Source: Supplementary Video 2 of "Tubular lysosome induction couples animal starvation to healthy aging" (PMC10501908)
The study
The authors work with the nematode C. elegans and ask how the shape of lysosomes (vesicles or tubules) in the gut relates to food intake, autophagy and health in old age. One tool is a transgene that over-expresses Drosophila small VCP-interacting protein (dSVIP) in the worm gut; in earlier fly work, SVIP over-expression in muscle increased tubular lysosomes.

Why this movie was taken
It illustrates the thrashing assay, in which worms are placed in a drop of M9 buffer on an agar plate and their body bends are counted for 1 min as a measure of mobility. The caption says wild-type and dSVIP gut over-expressing adults at day 10 of adulthood. The view is greyscale, with no fluorescent marker. In the first frame, the worm on the left is labelled SVIP-OE (magenta text) and the one on the right WT (blue text). The last frame shows two worms without genotype labels and faint overlay text; which worm is which there, and whether the file joins several clips, is unsure. No scale bar or clock is visible in these two frames; frame interval and playback speed are not stated.

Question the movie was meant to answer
How do wild-type and dSVIP gut over-expressing worms move in liquid at this age, and do they differ?

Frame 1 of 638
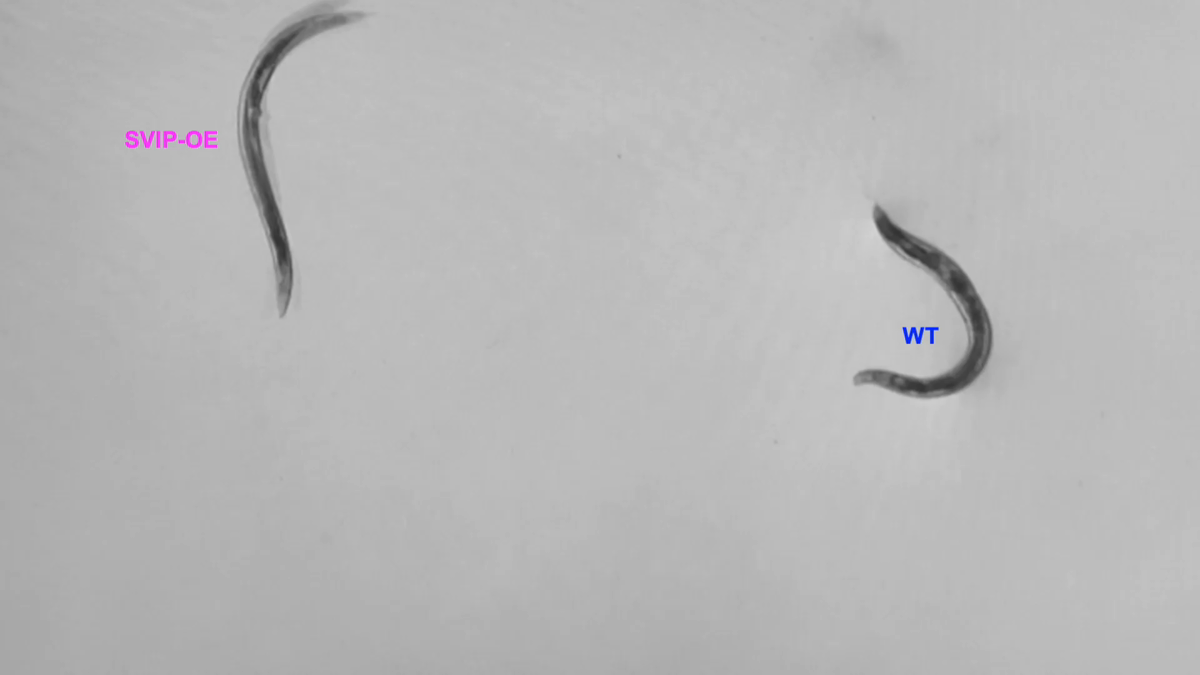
Each animal here is a ten-day-old adult worm whose swimming depends on nerve and muscle working together. From other work, cholinergic motor neurons contract body-wall muscle on one side while GABA neurons relax the opposite side; proprioceptive feedback helps the alternation travel along the body. In liquid, low mechanical load favours fast, C-shaped bends. With age, motor-neuron signalling and then muscle structure decline, so thrashing slows.

The intestine, probably most of the dark granular material along each body in this unstained view, is where the transgene acts. It raises dSVIP, a partner of the VCP ATPase that promoted tubular lysosomes in fly muscle. Because the gut does not drive bending itself, any difference in thrashing would imply that gut physiology influences neurons, muscle or general health, for example through nutrient supply or secreted signals. Lysosomes cannot be seen here.

The wild-type worm holds a deep C-bend, so its muscles can still shorten one side strongly, or have not yet released it. The SVIP-OE worm curves mainly at one end, where a faint doubled outline suggests that this end was moving during capture, while the rest is nearly straight. One posture gives no bend rate, so the genotypes cannot yet be ranked.

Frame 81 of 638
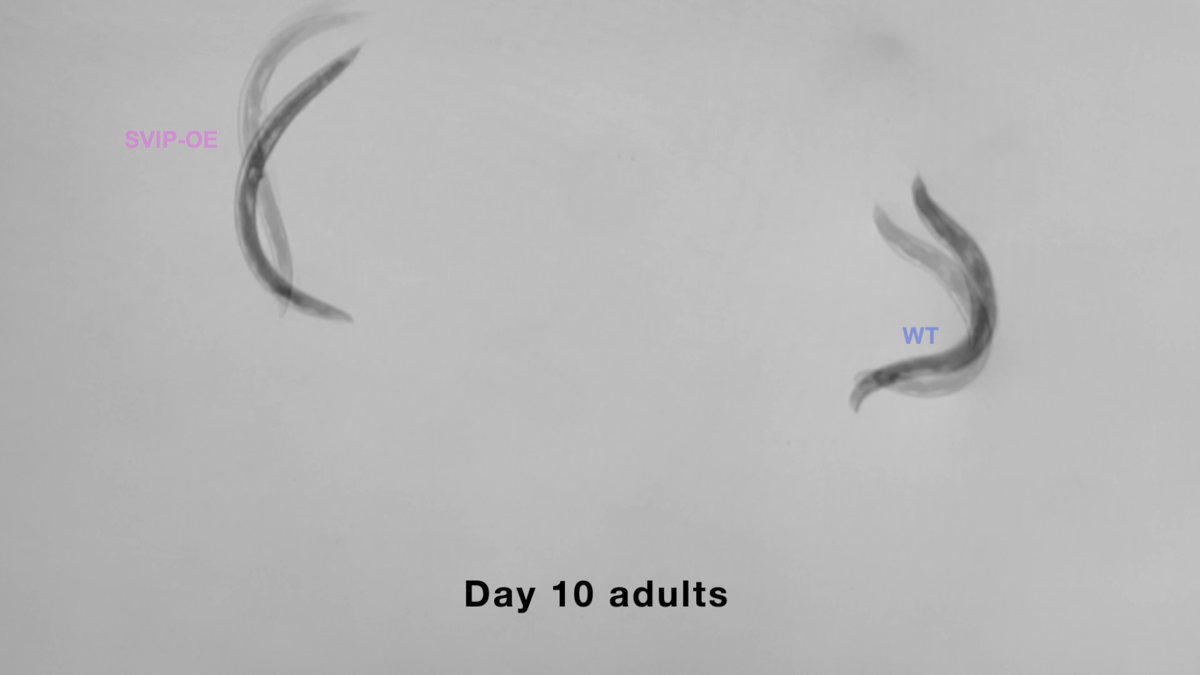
The SVIP-OE worm is swimming by switching contraction from one side of the body to the other. Beneath the fading opening still, its moving image first bows one way and, 13 frames later, bows the opposite way along most of its length. The muscles on the new inner side have shortened while the opposite side lengthened, so alternating excitation and inhibition still work at day 10.

The wild-type worm changes less over those same frames. Its C opens but keeps the same concave side at mid-body, while one tip hooks the other way, probably a new bend starting at that end or the old one leaving; head and tail cannot be told apart here.

The long unchanged stretch before this was a frozen title image, so my earlier remark that wild type "holds" a deep bend says nothing about sustained contraction or slow release. Two moving postures hint at a larger swing in SVIP-OE, but the worms may simply be at different phases of their strokes, so bend rates remain unknown.

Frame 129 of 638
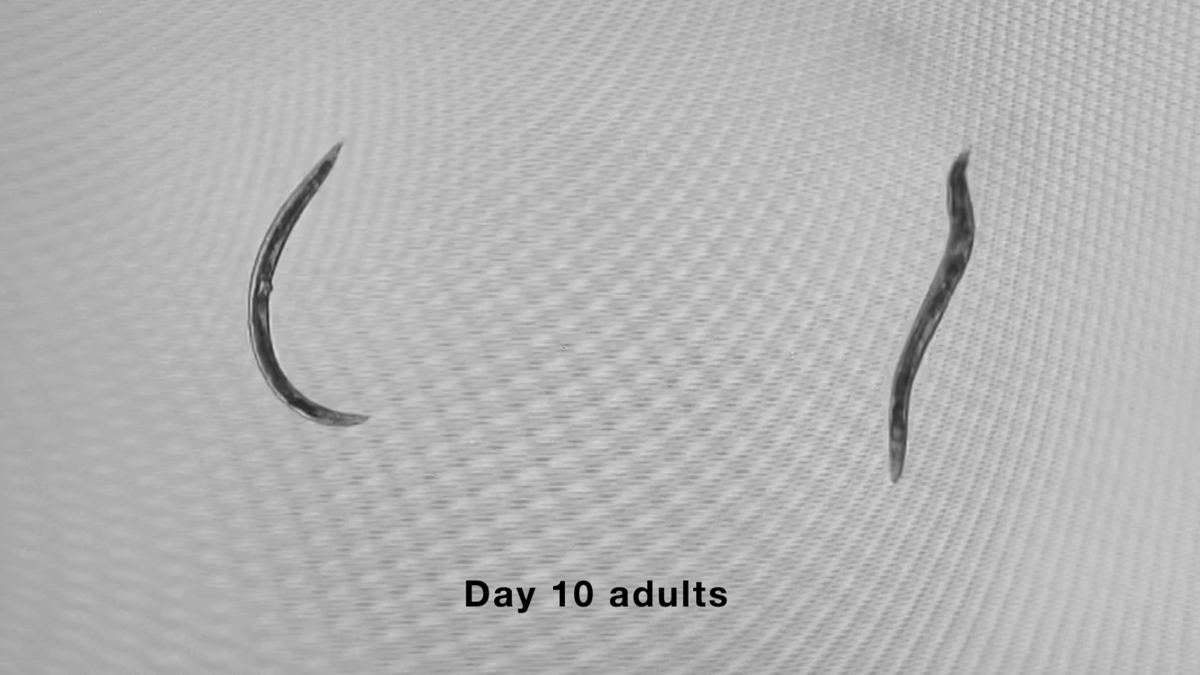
The SVIP-OE worm keeps up a fast bending rhythm while the wild-type worm moves through little more than one slow bend. In SVIP-OE, the concave side at mid-body switches at least four times in these 48 frames, roughly two full cycles, ending in a deep C. New bends appear first at the lower end and then reach mid-body as the animal shifts that way, so this end is probably the head and the wave runs backward, as in forward swimming.

In wild type, the original bend slides toward the upper tip and flattens, leaving a gentle opposite curve behind it. The wave still propagates, but slowly, and the body extends into a shallow S. Weaker or slower motor drive, reduced muscle force, or a temporary pause could explain this.

Both worms share one field, so the unknown frame rate does not affect the comparison, and differing stroke phase alone no longer explains it. It is still one animal per genotype over a short interval.

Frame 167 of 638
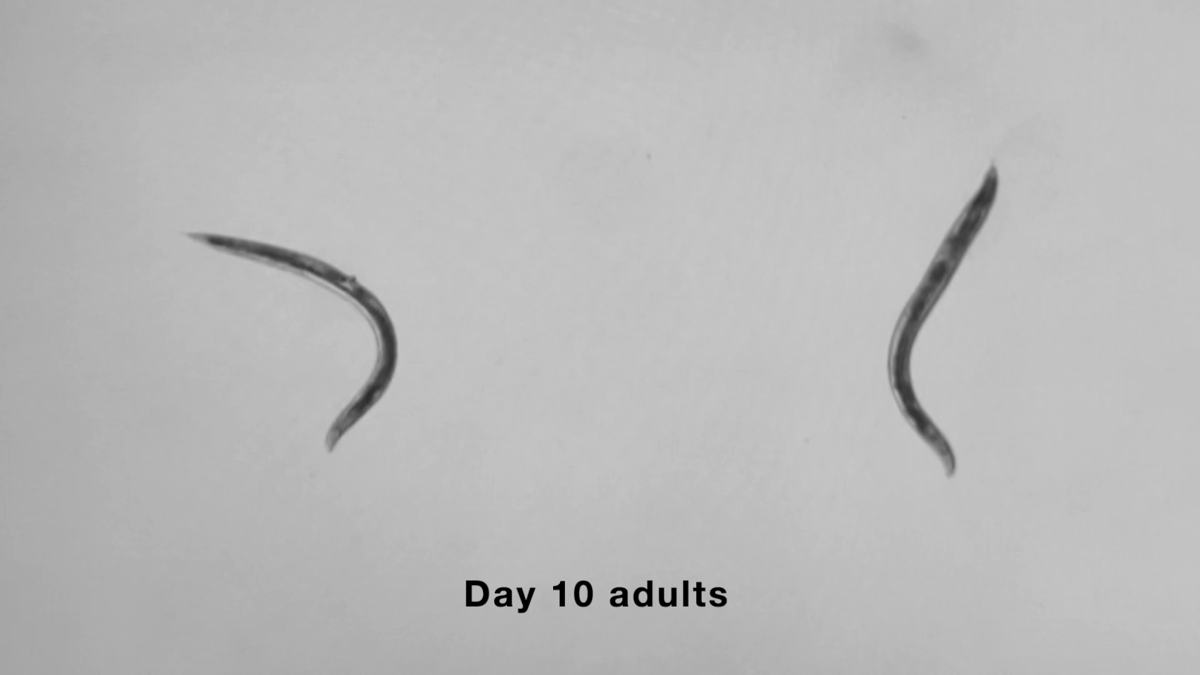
The SVIP-OE worm completes only one side-to-side switch here, so its rhythm is less steady than my "fast bending rhythm" implied. Its deep C tightens toward the upper end and lasts about half the interval. A new bend then starts at the lower tip, forms an S and sweeps to mid-body, reversing the curve. A small mid-body bump, probably the vulva, goes from the inner side to the outer, so a ventral bend gives way to a dorsal one. That ventral bend lasted about 34 frames at mid-body, against 9 to 13 for each half-stroke of the first bout.

The wild-type worm straightens, then probably rolls about its long axis. Within about ten frames (149 to 159) a pale patch just ahead of mid-body passes to the other edge, and the hooks at both tips flip together, far faster than this animal bends. A clear bend deepens in its probable head half at the same time. Relative to the patch, it lies on the same anatomical side as the opening C and opposite the gentle front curve it replaces. Its circuit can still start bends, which favours slow or intermittent drive over muscle too weak to bend.

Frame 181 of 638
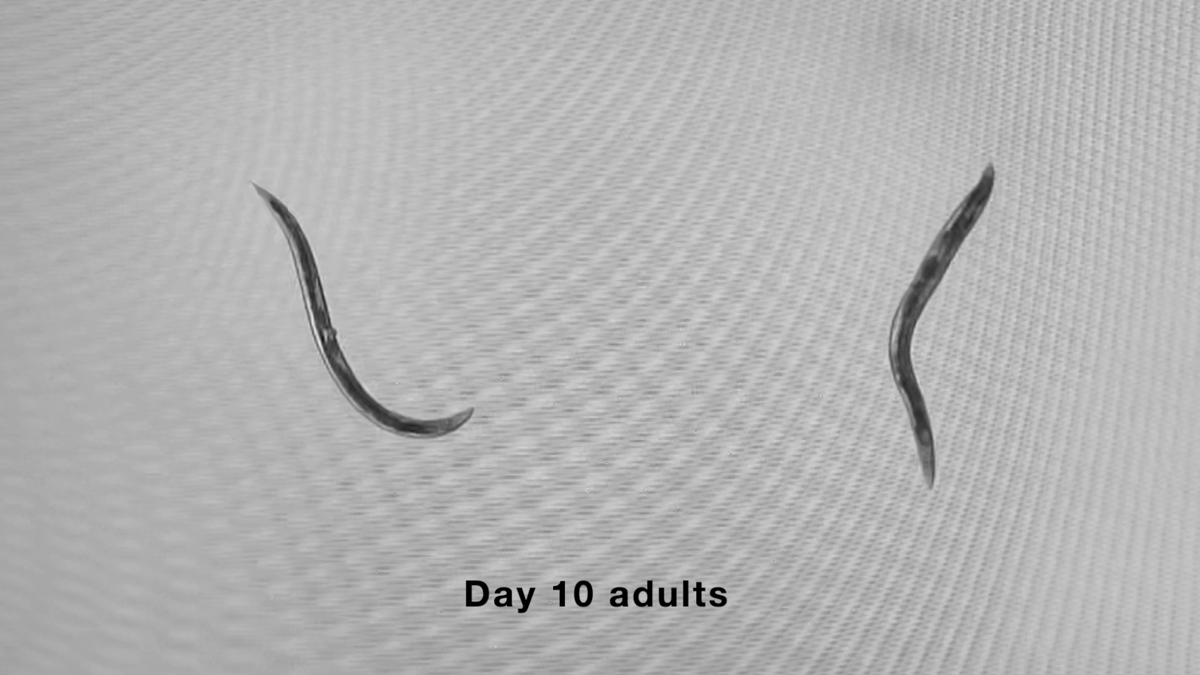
The SVIP-OE worm drives a new ventral bend through its front half within 14 frames. The probable head end straightens first and swings across, then curls the other way, and the change of curvature spreads back almost to the vulva bump. That bump was on the outer side of the dorsal bend and now lies on the inner side of the new one, so a dorsal bend is giving way to a ventral one. Ventral muscles in front have probably shortened while dorsal muscles relax, while the tail half keeps a remnant of the dorsal curve. This head-to-tail delay again fits a propagating forward-swimming wave. The dorsal bend has lasted about 21 frames at mid-body, shorter than the ventral C before it but longer than the 9 to 13 frames of the first bout, so the worm has not returned to its first pace.

The wild-type worm only partly opens its bend. Its probable head end swings toward the opposite side, while mid-body stays concave on the same side and the rear scarcely moves. This may be relaxation or the slow start of a counter-bend. The pace difference is clear again, though still over a short interval.

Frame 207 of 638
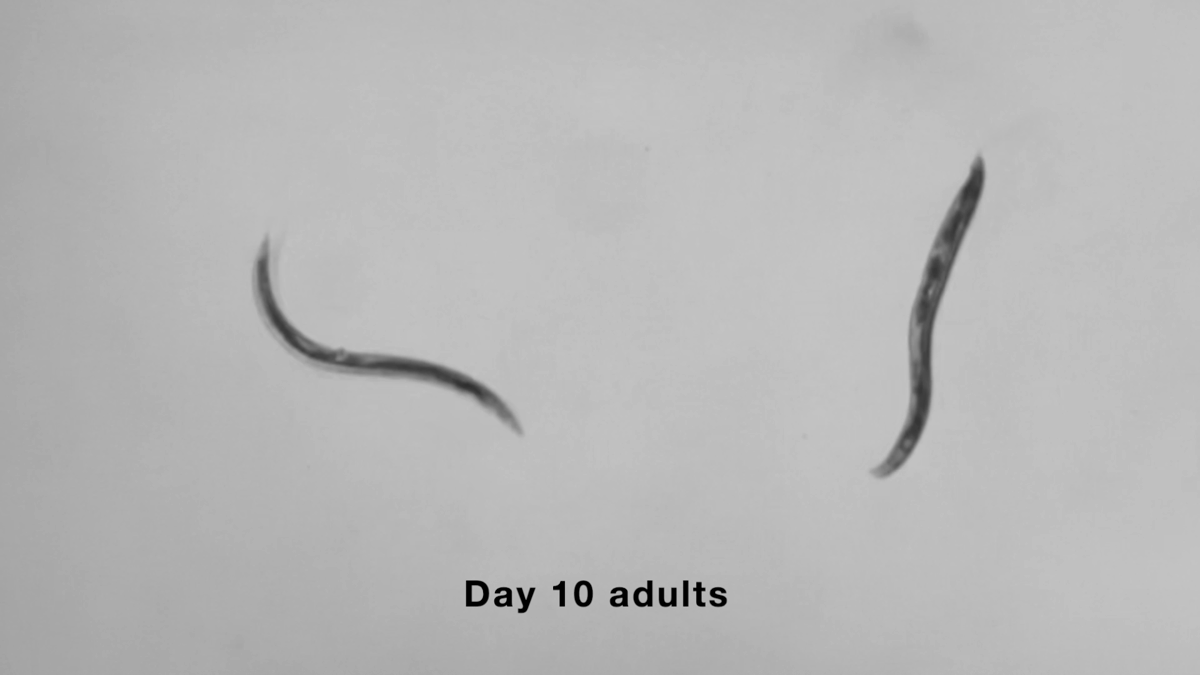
The SVIP-OE worm carries its ventral bend through to the tail, then begins the opposite stroke. The tail loses its remaining dorsal curve and the whole body closes into a deep C with the vulva bump inside, so ventral muscles are probably shortened along nearly its full length. The C changes little for about eight frames. The probable head then unbends, swings out and curls dorsally, and the straightening reaches the vulva while the tail is still ventrally bent. This ventral half-cycle takes about 30 frames at mid-body, two to three times as long as those of the first fast bout and longer than the dorsal one of about 21 before it. The pause in the C seems recurrent, and both long Cs were ventral, which could mean slower release of ventral drive.

The wild-type worm answers the earlier question: its head-end swing becomes a shallow counter-bend, not just relaxation. The older mid-body bend flattens as it shifts tailward, so its wave travels, but with smaller, slower curvature. Both animals coordinate; SVIP-OE still bends more deeply.

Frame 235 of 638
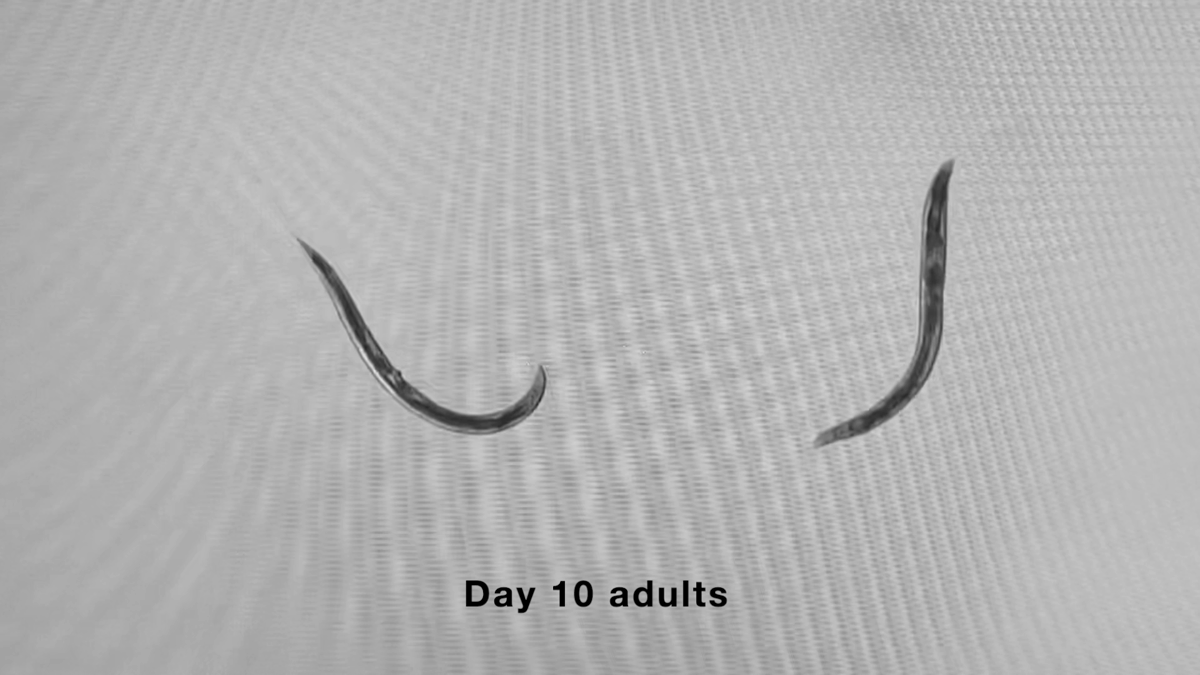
The SVIP-OE worm finishes its dorsal stroke and starts another ventral one. Dorsal shortening arches the front half with the vulva outside. This arch creeps tailward for about nine frames before the head unbends and curls ventrally, and the new bend reaches the vulva as the dorsal curve leaves the tail. The worm has returned to its frame 181 phase after about 54 frames, roughly half the pace of its first bout. The two half-cycles are unequal: mid-body stayed ventrally bent for about 30 frames but dorsally for only about 20, as in the cycle before. The slowing therefore falls mostly on the ventral half, which supports slow ventral release.

The wild-type worm nearly straightens, hesitates, then probably rolls back about its long axis. Around frames 223 to 229 the pale patch returns to its first edge and the hooks of both tips flip again, while the head half swings over. The bend that then deepens looks like a continuation of the counter-bend, but relative to the patch it lies on the opposite side, the side of its earlier deep bends. The counter-bend therefore never became a deep mid-body reversal. The new bend becomes substantial, so muscle can still shorten strongly on that side. SVIP-OE still switches more often.

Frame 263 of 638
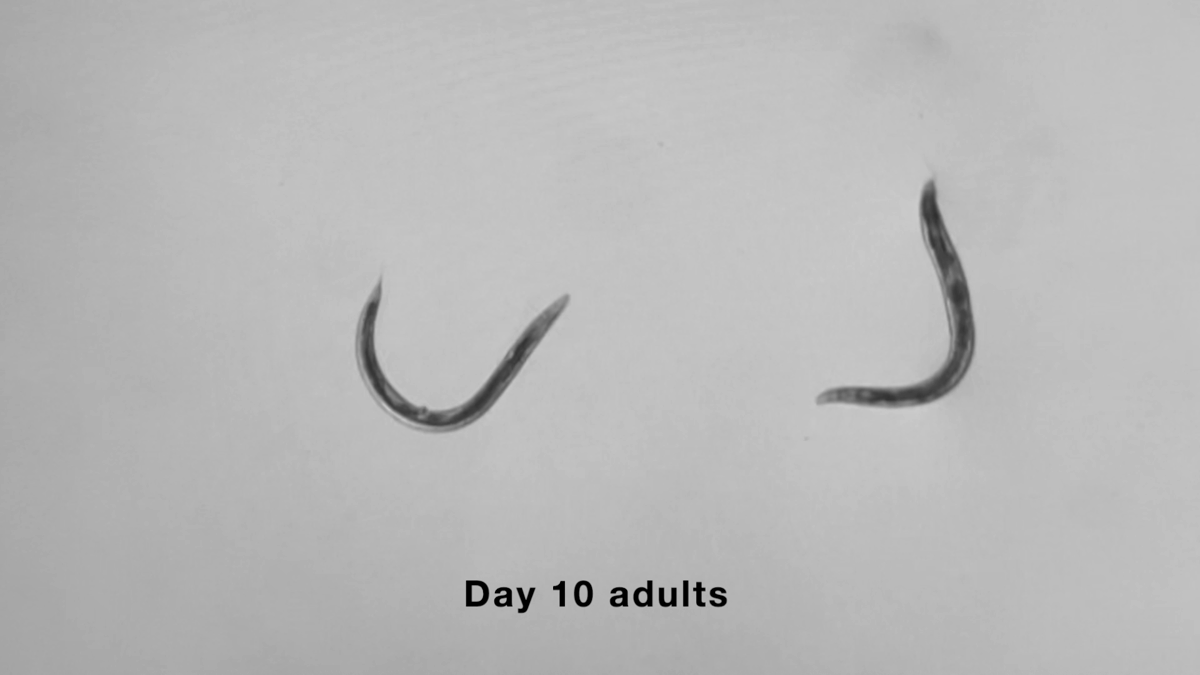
The SVIP-OE worm carries its ventral bend to the tail, then abruptly releases the front half. Ventral muscles first shorten from front to rear until the body closes into a narrow C with the vulva bump inside. While the C looks almost still, its curvature keeps moving: the head straightens as the tail bends further, so what I called a recurrent pause is partly a slow wave. Within about five frames the head half then swings out straight, with the ventral bend left around the vulva and tail. Slow build-up and fast release would fit a circuit that switches at a stretch threshold, as proposed from other work. This release comes about 56 frames after the last similar one, so the slower rhythm is now fairly regular.

The wild-type worm deepens the same bend over the first half, barely moves, then tightens it slightly while its tail keeps an opposite curve. Mid-body does not switch sides. Its muscles bend well, so slow switching, rather than failed contraction, remains the likelier limit.

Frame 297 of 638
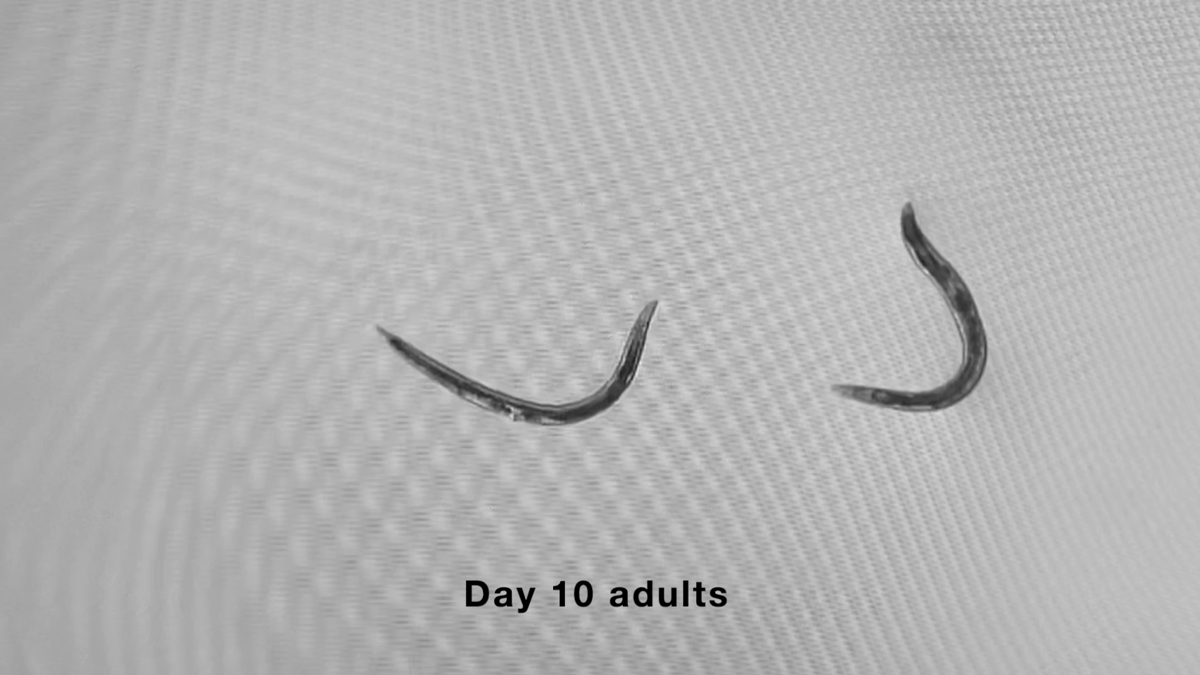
The SVIP-OE worm completes a shallow dorsal stroke, then rolls about its long axis and restarts with another dorsal bend. After the fast release, dorsal muscles arch the front half with the vulva outside, but the arch flattens instead of deepening into a C. Around frames 281 to 285, with the body nearly straight, the vulva bump passes to the opposite edge at the same point along the body, and pale patches appear behind it. The front then arches the same way as before, but with the vulva now inside, so this is probably a brief, shallow ventral bend. The head next curls across and a bend reaches the vulva from outside, so it is dorsal. The order dorsal, ventral, dorsal is therefore probably preserved, with the ventral phase cut to about nine frames. Uneven drive to the left and right muscle strips or fluid forces could cause such a roll. Fast release without a deep C also weakens a simple stretch threshold.

The wild-type worm tightens the same bend, hooking its probable head inward, then stays nearly still. Mid-body never switches sides, so reversal remains its slow step.

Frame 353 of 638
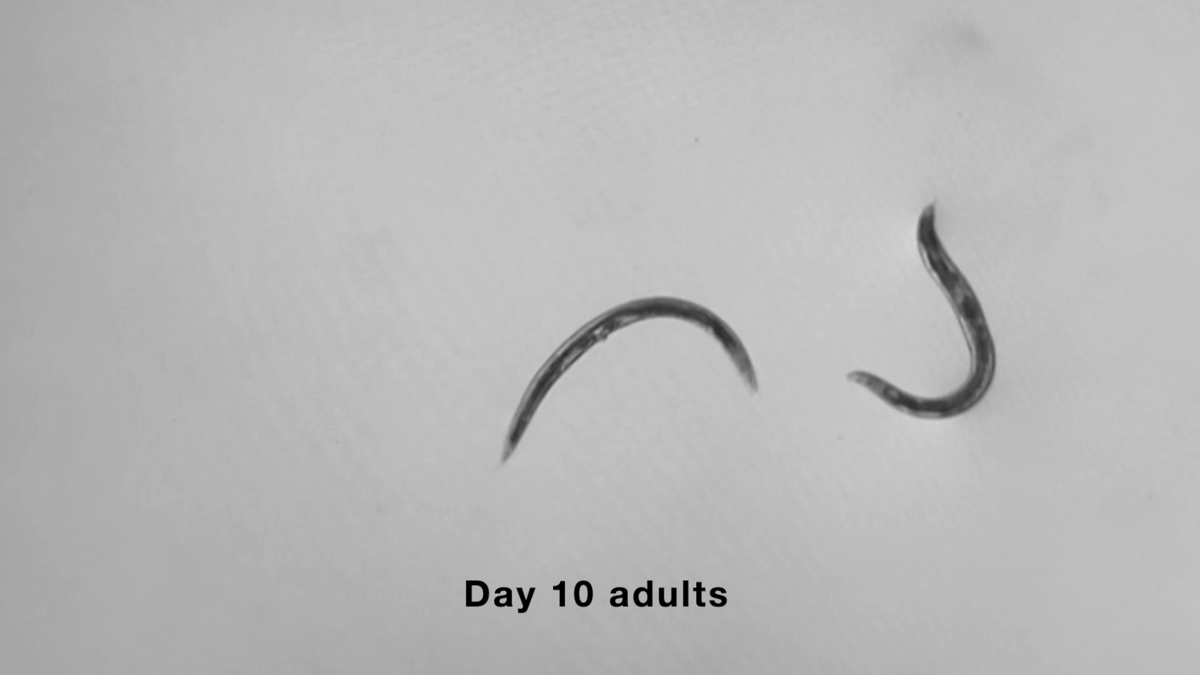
The SVIP-OE worm returns to a faster stroke, so its slow rhythm was one phase rather than a fixed limit of its motor system. Its head half first swings out of the dorsal bend into a shallow ventral curve, which passes tailward as the head curls dorsally again. That dorsal bend reaches the vulva about 20 frames after the start, and successive dorsal bends reach mid-body about 23 frames apart, the pace of the first fast bout. The ventral phase between them lasts only about seven frames at mid-body. The front then swings out and ventral muscles shorten until nearly the whole body forms a C with the vulva inside. The vulva stays on the same edge throughout, so no second roll occurs, and deep bends still form both ways after the roll.

The wild-type worm only curls its probable head slightly further inward, with no mid-body switch. In still fluid, body elasticity should open an unsupported bend, so muscle tone probably persists. A quiescent pause, known from other work to interrupt prolonged swimming (PMC2834598), would fit as well as age-related failure to switch.

